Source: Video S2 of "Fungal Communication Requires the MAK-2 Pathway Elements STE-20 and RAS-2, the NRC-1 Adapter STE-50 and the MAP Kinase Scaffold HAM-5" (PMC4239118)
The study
Genetically identical germinating spores (germlings) of this mold can attract each other, grow towards each other and fuse. The authors look for proteins that work with the MAK-2 MAP kinase cascade in this process, using affinity purification with mass spectrometry, protein interaction tests, mutants and live imaging.

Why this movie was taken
It is part of the description of HAM-5, a protein first found in a genetic screen for mutants that fail to undergo cell fusion. A functional HAM-5-GFP fusion (green), expressed from the ccg-1 promoter, is followed in living germlings. There is one panel and one colour, with two germlings in view; no other structure is labelled. Imaging is by spinning disc confocal microscopy with a 63x objective. The methods give 20 s intervals for up to 40 min in general, but the printed clock runs from 0 to 55:00.84, apparently minutes and seconds, over 104 frames, so the exact interval is unsure. No scale bar length is given.

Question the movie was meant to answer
Where is HAM-5-GFP in the two germlings, and does its distribution change over time as they interact?

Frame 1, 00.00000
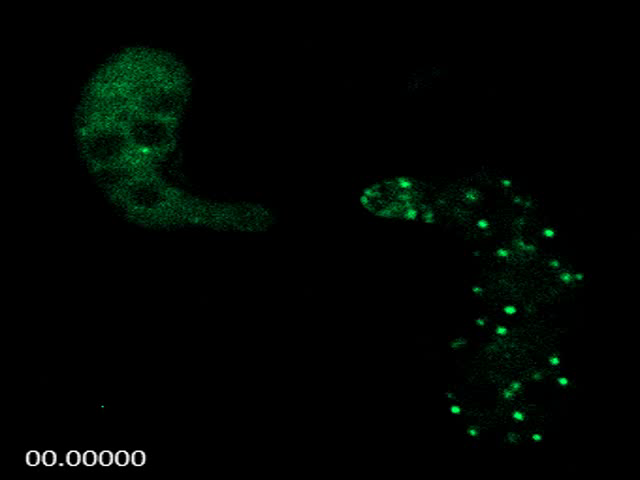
Two genetically identical *Neurospora* germlings are homing toward each other: each spore body has put out a short extension, and the two tips face each other across a gap, so they have not yet touched. In earlier work on such pairs, the MAP kinase MAK-2 and the protein SO took turns at the two tips every few minutes, in antiphase. This is thought to let each cell alternate between sending and receiving an unidentified attractant, so that identical cells do not respond to their own signal. HAM-5 is needed for fusion, and the movie tests whether its location also changes with this dialogue.

At this moment the partners are in opposite states. In the left germling HAM-5-GFP is almost entirely dispersed through the cytosol, with one clear punctum and no enrichment at the tip; the rounded areas it avoids are probably nuclei or vacuoles. In the right germling much of it has gathered into discrete puncta throughout the cell, leaving the cytosol dim, and it is crowded in the tip, including along its front edge. Because ccg-1 drives expression, the contrast more likely reflects protein assembly than transcription. One frame cannot show whether it is a fixed difference between cells or one phase of an oscillation.

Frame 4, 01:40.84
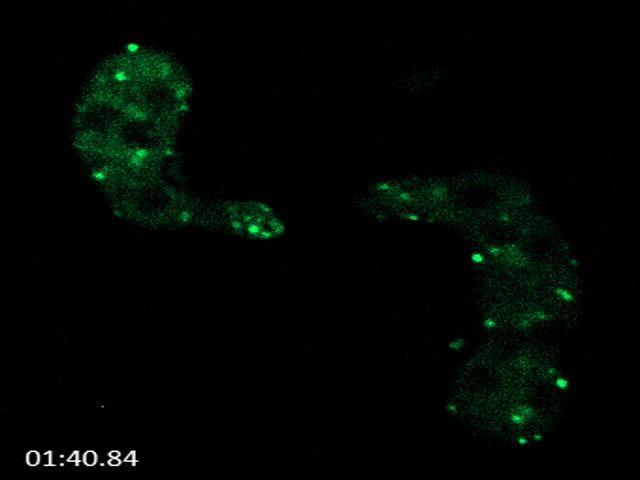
The two germlings are trading states, so the opening contrast was not a fixed difference between the cells. In the left germling HAM-5-GFP assembles first at the tip, where faint puncta appear by about 40 s and crowd the apex by 1:20. Puncta in the spore body, many near its edge, become obvious only later, as the cytosol dims somewhat. The right germling does the reverse: its tip loses the bright front edge, its body has fewer puncta, and its cytosol brightens. Puncta could simply leave the optical section, but the rising cytosolic signal argues that many are dissolving.

A swap in under two minutes points to reversible assembly of existing protein rather than new synthesis. In other work HAM-5 puncta still form without MAK-2 but no longer cycle (PMC4238974), so MAK-2 activity is more likely to drive the right cell's release than the left cell's assembly; neither is tested here. The tip-first order suggests that assembly begins where the partner's signal would be sensed. The overlap, with puncta at both tips midway, indicates a graded handover. The tips remain apart, and one reversal is not yet a rhythm.

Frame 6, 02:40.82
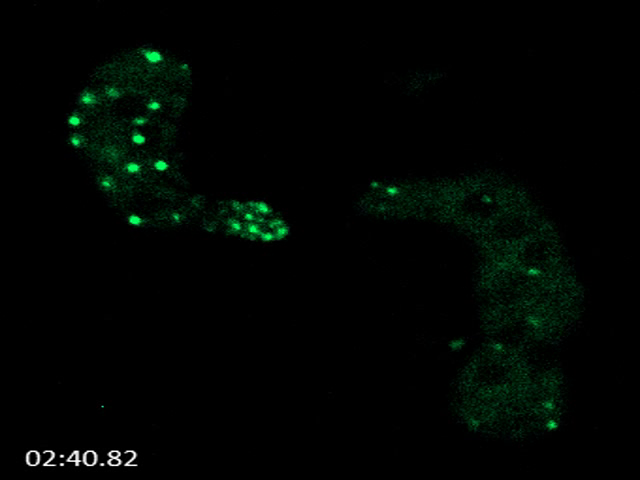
The swap of states is now nearly complete, leaving the pair close to a mirror image of the opening. The left germling keeps assembling HAM-5-GFP: its tip stays packed with small puncta, while its body has gained brighter, rounder ones as the surrounding cytosol fades. That pairing fits recruitment from a shared soluble pool, with growth or merging of existing assemblies as possible routes. The right germling has lost more puncta, keeping two on one flank near its tip and a few in its body, within an otherwise even cytosolic signal.

In the left cell, the brightest tip punctum has held its place over this minute, whereas many body puncta changed position or visibility. Tip assemblies are therefore probably tethered, perhaps to the cell cortex, and body puncta freer to move, although focus could contribute. If assembly marks active MAK-2 signalling, the left cell now has the stronger signalling tip, but MAK-2 is not imaged here.

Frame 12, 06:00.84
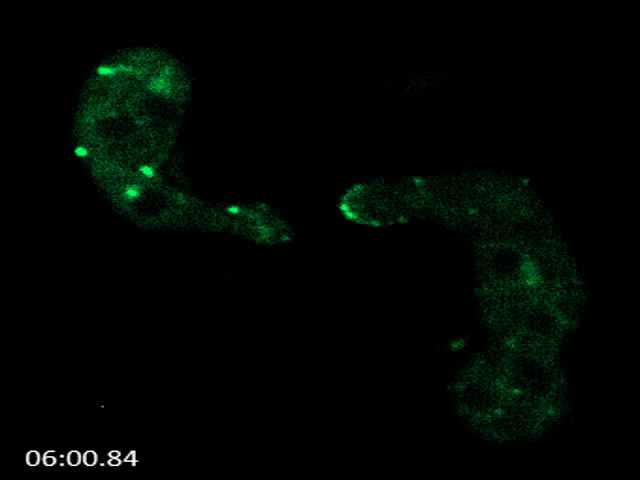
The germlings have traded states a second time, so each has been through both and the earlier reversal now looks like an antiphase oscillation. The right germling passes from assembled through soluble to assembling again within about six minutes: its cytosol holds almost no puncta by 4:00, a faint rim appears at its tip around 5:00, and HAM-5-GFP now forms a bright crescent along the front edge, with only faint puncta farther back. Tip-first assembly therefore repeats in the second cell, and the crescent suggests recruitment to the cortex or plasma membrane facing the partner.

The left tip keeps its packed, nearly stationary array until about 5:00, supporting tethering, then largely disperses by 6:00 as its cytosol brightens. A few large body puncta persist, so disassembly is uneven; bigger assemblies may dissolve more slowly. The right tip starts recruiting before the left lets go, so complete release by one partner is not the trigger. A timed signal or feedback between the cells is plausible. The tips remain apart, but the gap has shrunk by more than a third since 2:40, mainly because the right tip advances, so growth continues during the exchange.

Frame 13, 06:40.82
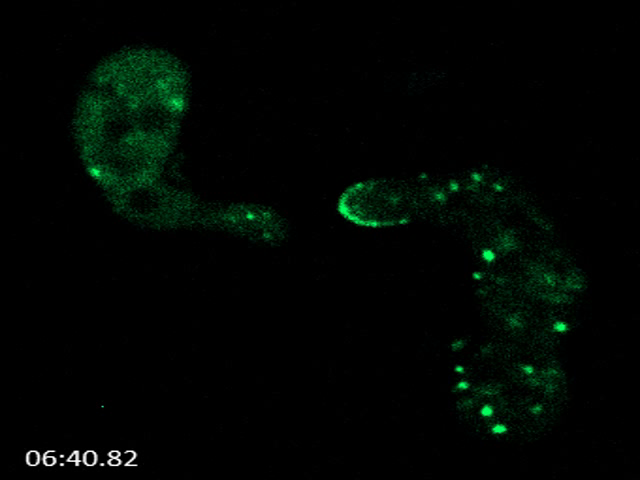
The right germling now extends HAM-5 assembly from its tip to the whole cell. Its body, nearly free of bright puncta 40 s ago, has a dozen or so, many along the cell edge, while its cytosol has dimmed. The tip crescent meanwhile becomes more continuous and still reaches back along one flank, so the body puncta probably draw on the soluble pool rather than on protein released from the tip. Tip first, body later repeats the order seen in the left cell. The puncta appear along the body with no resolvable wave, as expected if a diffusing signal or a cell-wide change in kinase activity makes HAM-5 prone to assemble; movement into focus alone would not explain the dimmer cytosol.

The left germling completes its release: only a couple of bright body puncta and a few small tip puncta remain in a more even cytosol. Larger assemblies thus do dissolve, only later. The pair is back near its opening arrangement, but the right cell is still assembling here, whereas at the opening it was about to release, so a full cycle must take longer than this. The tips remain apart.

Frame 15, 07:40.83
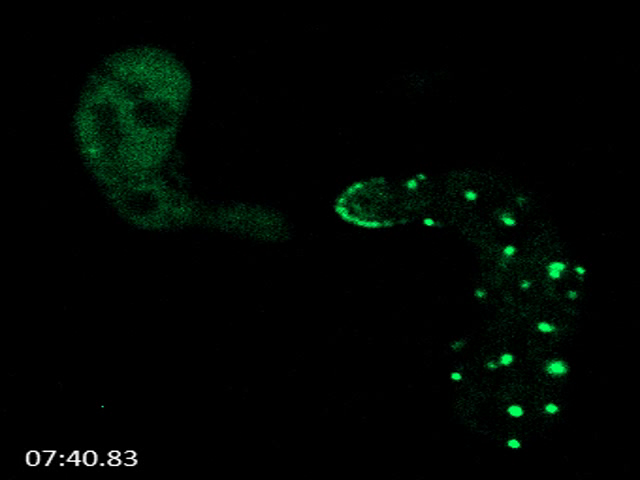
The pair now sits at an extreme of its cycle, with HAM-5 almost fully soluble in the left germling and strongly assembled in the right. The left cell loses its remaining tip puncta within about 20 s and by now keeps only one faint body punctum in an otherwise even cytosol, so its release runs to near completion.

The right cell continues to condense HAM-5. Hazy patches in its body give way to brighter, often larger puncta as the cytosol darkens further. Growth from the soluble pool fits this, and a touching pair in the mid-body makes merging possible, though unproven. Most body puncta cannot be matched between frames, but one on the flank of the spore body barely moves, so some body assemblies may be anchored too. A fainter, equally still spot just beyond it was already there when the cell was fully soluble, so it is probably not part of the cycle. The tip crescent persists and looks more beaded, suggesting clustered cortical sites. In other work HAM-5 binds kinases of the MAK-2 cascade (PMC4238974), so this would concentrate signalling in one partner at a time. The tips remain apart, across less than half of the opening gap.

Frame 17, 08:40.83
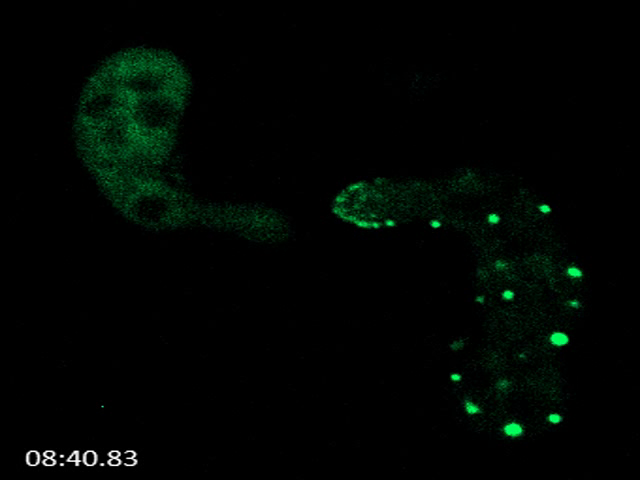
The right germling seems to be passing its peak of HAM-5 assembly and beginning to release it, again at the tip. Its crescent is still bright at 8:00, but by now it is thinner and broken into beads, and the cytosol just behind the tip has brightened slightly. Protein leaving the cortex for the soluble pool would explain both.

The body keeps fewer puncta, mostly large and bright ones, within a slightly hazier cytosol. Small assemblies may dissolve first or feed larger ones, although puncta leaving focus could contribute. Several along the cell edge, including the one on the spore body's flank, hold their places while interior ones rearrange, which strengthens the case for cortical anchoring.

The left germling has lost its last faint punctum and shows no tip recruitment yet. Visible HAM-5 assembly in the partner is therefore not needed for release to begin, unlike the earlier handover, when the two tips overlapped. An internal timer or delayed feedback could do this.

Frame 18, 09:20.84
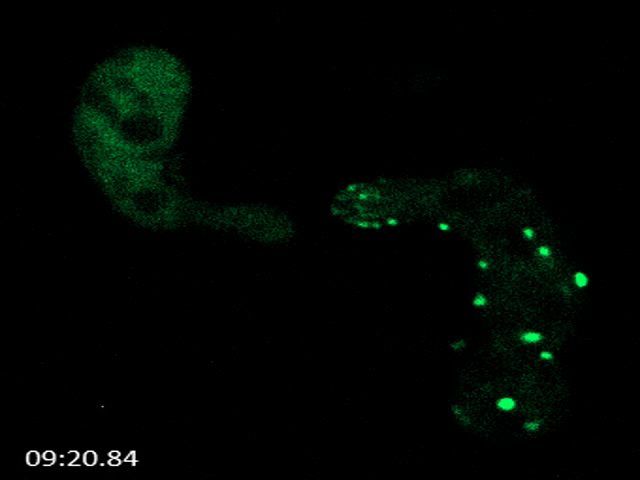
The right germling continues to release HAM-5 from its tip while its body stays assembled, so release, like assembly, starts at the tip. The front crescent has thinned to faint fragments and a few separate puncta, mostly on the flanks, and the cytosol behind it is a little brighter. The cortex facing the partner may respond first because kinase or phosphatase activity changes there first, though this is untested.

The body now holds about ten clear puncta, several still large and bright, but its cytosol has barely brightened, so net release there is small. One faint punctum on the inner edge brightened in place, suggesting local growth or a shift into focus. Along the spore body's flank, bright puncta have vanished or faded to a smear, so any anchoring there is temporary; the interior ones have moved too far to match with confidence.

The left germling remains fully soluble, with no tip recruitment. The right tip's release is therefore well advanced before its partner visibly responds, and the two tips remain apart.

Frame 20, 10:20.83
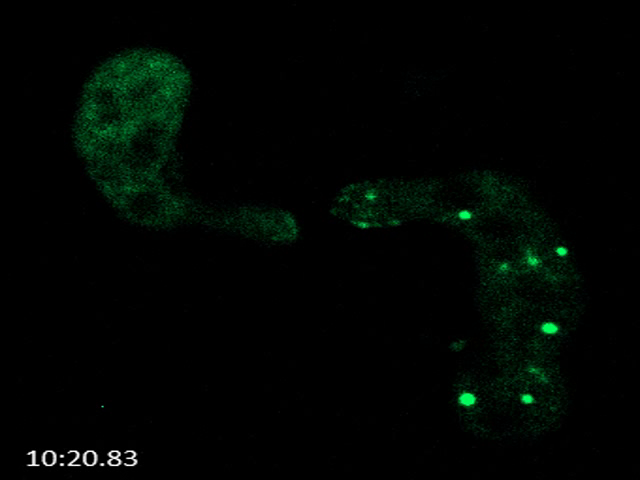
The left germling begins its next assembly phase, again at the tip: HAM-5-GFP, still even there at 9:40, now forms a faint rim along the front edge, while its body has no distinct puncta. Recruitment to the cortex facing the partner therefore recurs in the same cell, and begins after the right cell's release is well advanced. Loss of signalling at the right tip might lift an inhibition on the left, but a shared timer would look similar.

The right germling's release now reaches its body. Its tip keeps only a few weak puncta, and the body has gone from about ten clear puncta to five bright ones plus hazy remnants, within a brighter cytosol, as dissolution predicts. The bright survivors are mobile, so individual fates remain uncertain.

The left tip's two onsets, near 0:40 and 10:20, suggest a period of nine to ten minutes.

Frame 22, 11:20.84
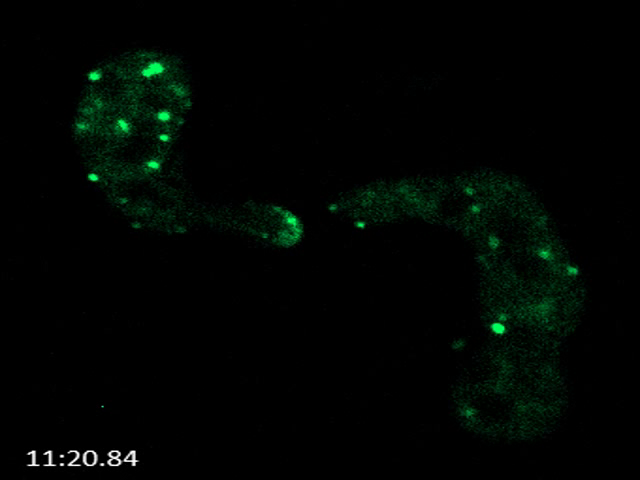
The left germling now spreads HAM-5 assembly from its tip to the whole cell as its partner dissolves most of what remains. The faint tip rim becomes a bright, beaded crescent, and its body, without distinct puncta at 10:20, has weak ones by 10:40 and about eight bright ones now, in a much dimmer cytosol. Tip-first assembly thus repeats in this cell, but the lag is as short as about 20 s, and some of the first body puncta form at the end farthest from the tip. That argues against slow spread along the cell and favours a fast-diffusing signal or a cell-wide switch. A touching pair there could be merging.

In the right germling, the brightest body puncta have dwindled to one large survivor among fainter ones, and the cytosol has brightened, again suggesting that large assemblies dissolve last. Its tip is nearly clear except for one spot at the apex and one on the flank; the latter is close to an earlier punctum, as a lasting cortical site would predict. The tips remain apart.

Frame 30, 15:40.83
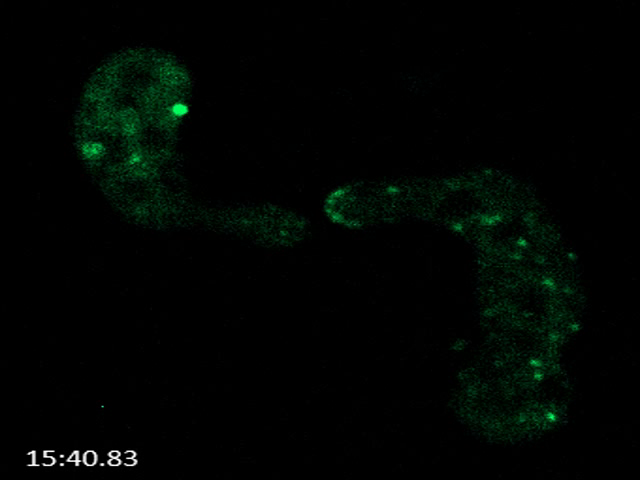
The pair completes another handover, and the alternation now looks like a sustained rhythm: tip recruitment began near 0:40 and 10:20 in the left germling, and near 5:00 and 14:40 in the right. That supports a period of about ten minutes, with the partners half a cycle apart.

The left germling's tip crescent is strongest around 12:00, then breaks into puncta and largely disperses by 15:00. Its body peaks later: around 13:00 to 13:20 it holds fewer, larger puncta in a dark cytosol, which suggests coarsening by merging or by growth at the expense of small ones. By now one bright punctum remains on the inner edge and a diffuse patch on the outer edge, and the cytosol has brightened.

The right germling, nearly all soluble from 12:00 to 14:00 apart from one outer-edge punctum, shows a faint tip rim at 14:40, then assembles HAM-5 along its body by 15:40. The gap between the tips is now only about an eighth to a sixth of its opening width, so growth has continued through the alternation, with the left tip covering more of the distance.

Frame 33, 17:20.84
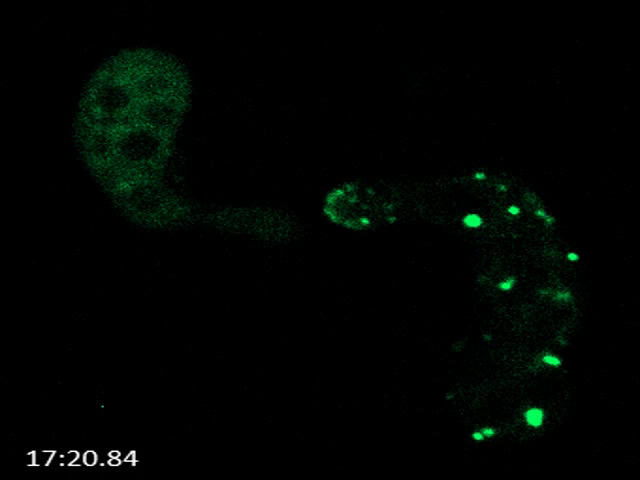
The right germling now condenses HAM-5 into fewer, larger body assemblies. Many small puncta at 16:00 give way by 17:20 to several big, bright ones in a nearly dark cytosol, so both soluble protein and small assemblies probably feed them. A close pair at the inner bend at 16:40 is followed by one larger punctum there, which suggests merging. An outer-edge punctum brightens without moving through the whole interval, so anchored sites can also grow in place. The tip crescent stays finely beaded and gains puncta just behind it; tethering may keep tip assemblies from coarsening.

The left germling releases its remaining HAM-5: the diffuse outer-edge patch is compact at 16:00, the inner-edge punctum is gone by 16:40 and the outer-edge one by 17:20, leaving an even cytosol around dark, unlabelled compartments. The pair matches its state near 7:40, supporting the ten-minute period. The tips remain apart.

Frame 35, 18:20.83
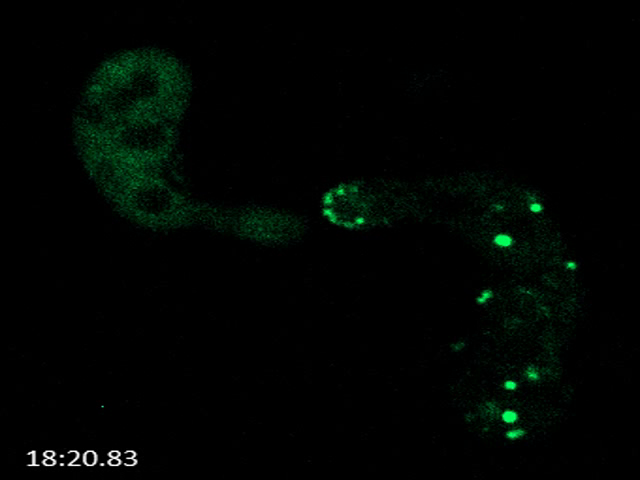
The right germling passes its peak of HAM-5 assembly and seems to be starting release, while its partner stays soluble. The puncta just behind its tip have largely gone by 18:20 and the cytosol there and in the body is slightly hazier, yet the beads on the front cortex persist. Two of these, one on each flank of the tip, hold their places, so cortical binding probably stabilises tip assemblies against early dissolution.

The body has fewer bright puncta. The large one at the inner bend stays bright while drifting away from the tip, whereas the one on the outer edge barely shifts but dims, so both mobile and anchored pools exist. The largest punctum in the spore body looks diffuse at 17:40, and a smaller, sharp one lies nearby at 18:20; movement through focus could explain this as well as shrinkage.

The left germling shows no tip rim, and its dark compartments rearrange. Both states fit the ten-minute period, and the tips remain apart.

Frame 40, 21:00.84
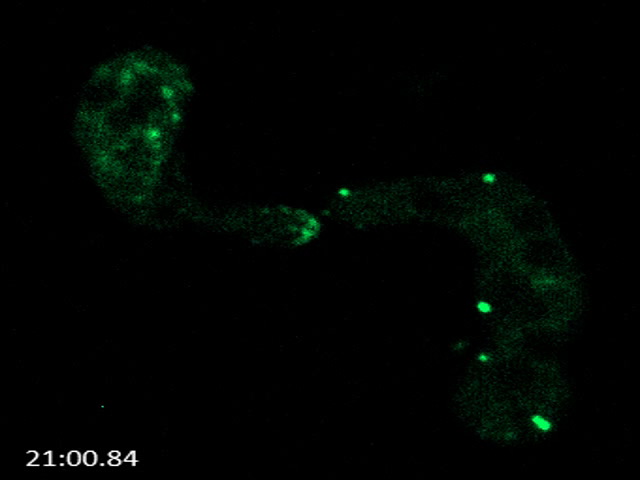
The pair hands over again, and the left germling starts its third observed assembly phase. HAM-5 returns to its tip as a faint rim around 20:00 to 20:20, then becomes a bright front crescent by 21:00, when puncta have also formed in the distant spore body. Onsets near 0:40, 10:20 and 20:00 to 20:20 strengthen the case for a regular ten-minute oscillator with tip-first assembly.

The right tip loses most of its front crescent between 18:40 and 20:00, before the left rim is clear. One flank punctum brightens by 20:20 and persists, so release is uneven even at the tip. The body's hazier cytosol shows net dissolution better than puncta counts, since bright survivors appear and disappear, probably by moving through focus.

The left tip appears to advance by 19:20, while HAM-5 is still soluble there, so visible assembly may not be required for growth. The tips are now very close; contact cannot be judged, and nothing indicates fusion.

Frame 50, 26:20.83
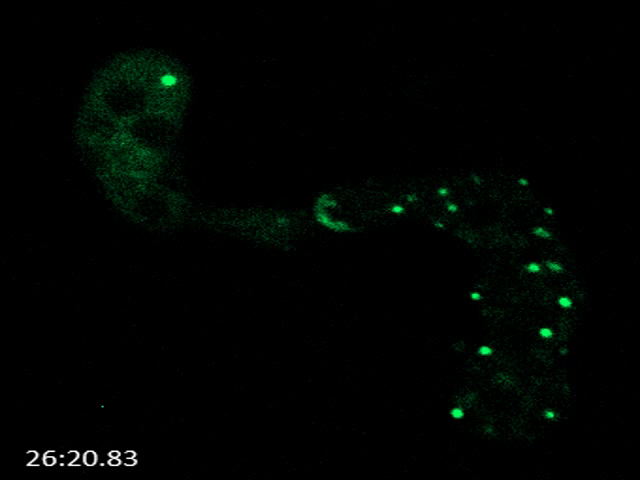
The pair completes another handover, and the tips now seem to have met. The right tip advances during this interval, closing the visible gap by about 23:40 while its HAM-5 is still soluble, so visible assembly again seems unnecessary for growth. Opposite HAM-5 states persist across this probable contact, which argues against free cytoplasmic mixing and therefore fusion.

The left germling is strongly assembled by 22:00, then condenses body HAM-5 into fewer, larger puncta. Its tip thins by 23:40 and keeps one clear punctum at 24:40; one large body punctum remains now, in a brighter cytosol.

The right germling is almost fully soluble at 22:40. HAM-5 rims its tip by 24:40, then fills its body with faint puncta by 25:20 and over a dozen mostly bright ones now. By 25:20 this rim lies where the left tip's front had been, which supports contact. Its onsets, near 5:00, 14:40 and 24:40, fit the ten-minute period. A weak outer-flank punctum survives the soluble phase and is brighter by 24:40, so a lasting site may seed new assembly.

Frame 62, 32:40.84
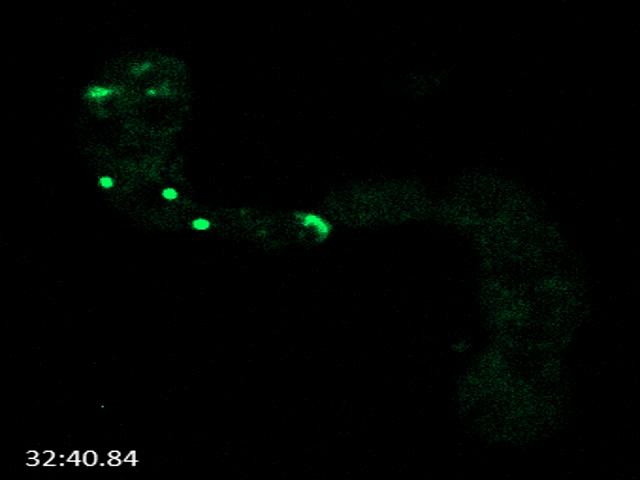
The germlings keep alternating across what looks like sustained contact. The left cell, fully soluble from 27:20 to 29:20, starts its fourth assembly phase by 30:40, about ten minutes after its third. A short bar at the contact at 30:00, before any distinct left body puncta, is probably its first recruitment, so tip-first assembly seems to hold. HAM-5 then packs into a short, dense arc where its tip abuts the partner, so recruitment is probably focused on the contact site. The arc reaches ground formerly marked by the right cell's rim, suggesting that the tips have pressed or slid together.

In the left body, a few puncta at 30:40 become many and then condense into three large, round ones plus a ragged patch, while the cytosol darkens; this again fits growth or merging. The right cell releases in its usual order: its rim is only hazy by 29:20, while about six clear body puncta persist until then, two at 30:40 and none by 31:40. A spot beside the interface at 30:40, probably in the right tip, fades last.

Such opposite states still argue against cytoplasmic mixing. Contact alone therefore does not stop the oscillator, and HAM-5 might also act at the interface before fusion.

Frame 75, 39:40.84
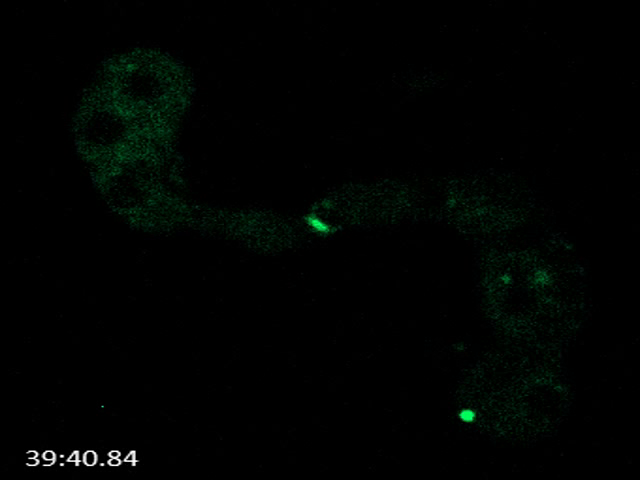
The alternation continues across the contact, but HAM-5 no longer fully leaves the place where the cells meet. The left cell dissolves its body assemblies: three large puncta persist at 33:40, two at 34:40, only weak remnants at 36:20 and none by 37:20, while its cytosol brightens. The right cell takes over on the ten-minute schedule, with faint body puncta by 34:40 and over a dozen, many of them bright, by 36:20. These condense to two large ones at 38:40, then one bright punctum in the spore body and two hazy spots nearer the bend.

The interface stays labelled throughout, tightening from a ragged arc capping the left tip to a compact band that, at 36:20, curves around the right tip. Its signal more than halves between 33:40 and 38:40, as the left body dissolves, then edges up by 39:40. That suggests a partial handover between apposed cortices, although two membranes this close cannot be resolved. The band outlasts most right body puncta, reversing the earlier tip-first release, so contact probably stabilises some HAM-5 there. In other work, HAM-5 likewise stays at the contact until the cytoplasms mix (PMC4238974). The cytosols remain unequal, so nothing yet shows mixing.

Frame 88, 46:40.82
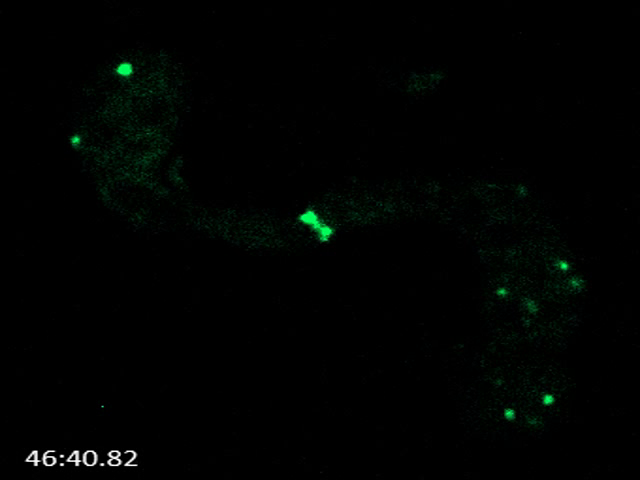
The germlings complete another alternation while HAM-5 builds up where they touch. The left body begins its fifth assembly phase, with about ten small puncta at 40:40, ten minutes after its fourth. These give way to a few large, bright ones by 42:40, while the right cell is almost fully soluble. The right body then re-forms puncta by 44:20, again on schedule, and the left keeps only two bright ones by 46:40. The rhythm therefore still runs in two separate cytoplasms, which argues against mixing at least until about 44:20. By now both cytosols are dim, so their contrast is less informative; bleaching or recruitment to the contact could contribute.

The contact band never clears, but it still swings with the left cell. Its signal at least doubles from 39:40 to 44:20 as the left body assembles, peaks around 45:20 and is a little lower by 46:40. A retained pool topped up mainly from the left would explain this, though its membrane cannot be assigned. From about 44:20 the band's middle lags its ends, and by now it is two bright lobes joined by a thinner middle. The lobes could be a ring seen edge-on, perhaps around a site of wall remodelling or a future pore, but uneven clustering would look similar.

